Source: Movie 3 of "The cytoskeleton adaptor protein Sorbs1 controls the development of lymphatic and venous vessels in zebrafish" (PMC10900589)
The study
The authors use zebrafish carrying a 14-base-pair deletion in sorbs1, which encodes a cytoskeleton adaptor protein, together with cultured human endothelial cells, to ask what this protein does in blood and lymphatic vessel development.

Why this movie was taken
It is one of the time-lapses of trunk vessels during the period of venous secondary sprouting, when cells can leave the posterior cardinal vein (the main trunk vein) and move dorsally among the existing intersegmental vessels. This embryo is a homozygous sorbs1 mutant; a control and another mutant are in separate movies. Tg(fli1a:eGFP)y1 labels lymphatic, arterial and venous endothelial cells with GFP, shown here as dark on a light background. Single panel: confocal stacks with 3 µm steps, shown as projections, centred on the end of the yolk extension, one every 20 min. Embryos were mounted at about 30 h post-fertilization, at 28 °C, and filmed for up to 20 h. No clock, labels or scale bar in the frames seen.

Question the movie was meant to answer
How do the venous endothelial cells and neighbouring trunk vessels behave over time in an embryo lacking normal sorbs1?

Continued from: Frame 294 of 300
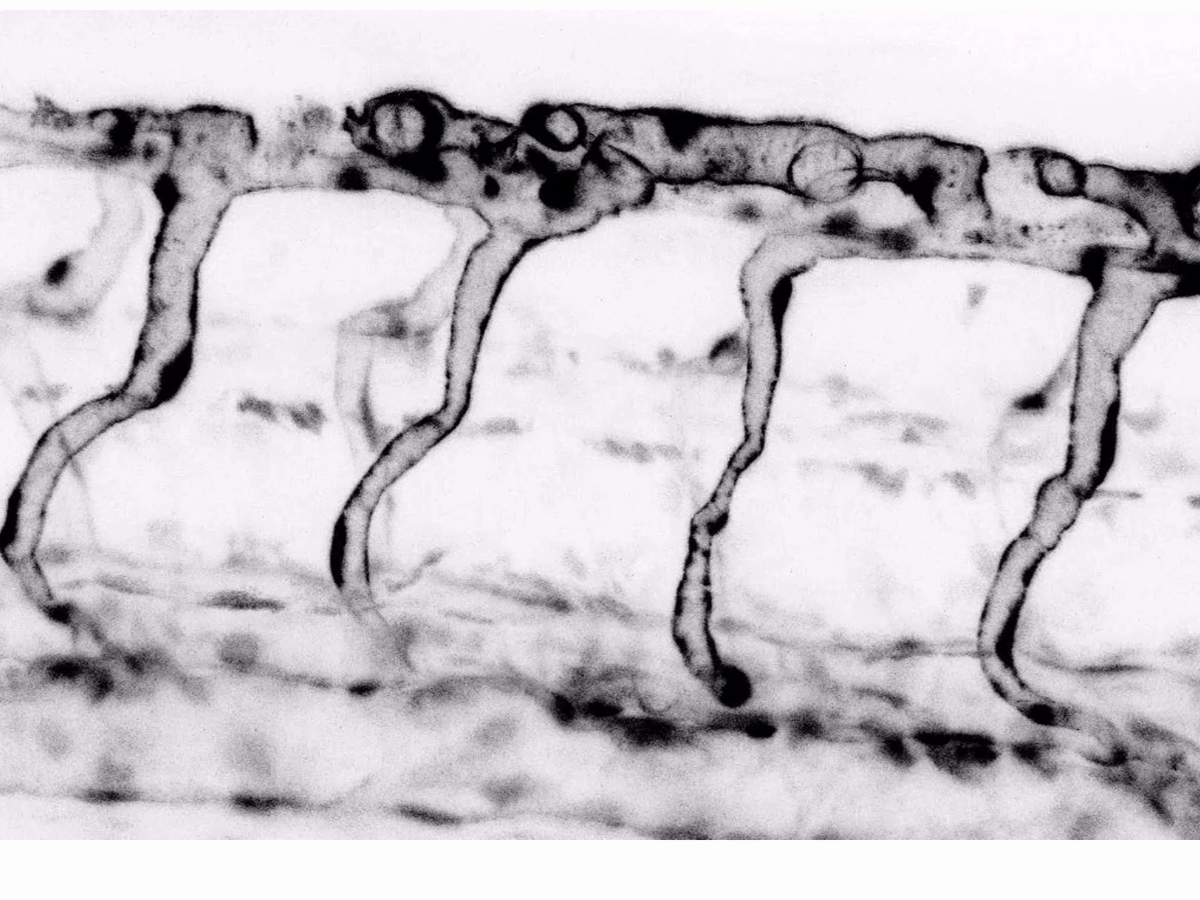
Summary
Endothelial tubes in the zebrafish trunk form when sprouting cells meet, build junctions and open lumens, which blood pressure probably helps inflate while cell contraction resists. The movie holds 59 stacks 20 min apart, about 19 h, so each frame is about 4 min. By frame 27 (about 2 h), lumen had spread through the third and fourth intersegmental vessels. The second vessel's tip cell joined the far dorsal vessel at frame 62 (4 h), but this link was lost by frame 108 (7 h). The third vessel's separate lumens merged at frame 128 (8.5 h). New left–right links then lasted: an arch from the fourth vessel (by frame 168, 11 h) and a ring-like joint on the second vessel's arm (frames 198–234, 13–15.5 h). The near-side gap closed by frame 234, when the arm also met a stub on the third–fourth bridge. Between frames 188 and 209 a cell in the fourth vessel's contralateral partner fragmented and its lower half was lost for good. At the end, the third vessel was narrow with a solid base, while the fourth stayed open.

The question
The movie answers this partly. In this mutant, I saw no venous cell clearly migrate dorsally, and no definite parachordal cell at the midline, in about 19 h. A blunt knob rose from the aorta–vein boundary and sank back (frames 92–113), large dense bodies bulged the other way, into the vein (frames 138–158), and a fine process near the second vessel's base gained no cell body. The first vessel's root reached the boundary and became hollow and forked (frames 204–294), so a hidden venous connection there is possible. In the study's control movie, vein-derived processes or sprouts reached, or nearly reached, three of four near-side vessels within about 7 h; the other mutant did send sprouts, one spreading at the midline. Delayed or reduced secondary sprouting fits, and endothelial motility was not globally lost. But these are single embryos, the vein is faint and overlapped, and attributing the defect to sorbs1 needs numbers and rescue.

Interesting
1. Two vessels seem to regress: the contralateral fourth loses a fragmenting cell and its lower half, and the third repeatedly pinches at one waist (frames 62, 188, 234, 294) and ends with a closed root. When secondary sprouts are blocked by ccbe1 loss, about 38% of intersegmental vessels show regression of their aortic connection (PMC6737902), so this could follow missing venous connections. The loss is clear; the cause is not. A death reporter, labelled red cells and controls would test it.

2. Early left–right links fail by frame 108, while later ones and the near-side joint persist. Junction maturity, tension or flow may decide which survive; projection overlap limits certainty. VE-cadherin imaging in single optical sections, then mild actomyosin inhibition, could test this.

3. Dense cells at the aorta–vein boundary round up and leave ventrally (frames 123–163). They could be blood-forming cells leaving the aortic floor, which starts around 28 h (PMC11136496), rather than failed venous sprouts; the control also shows such round cells. My confidence is low. A runx1 or cd41 reporter beside flt4 or Prox1 would distinguish these.

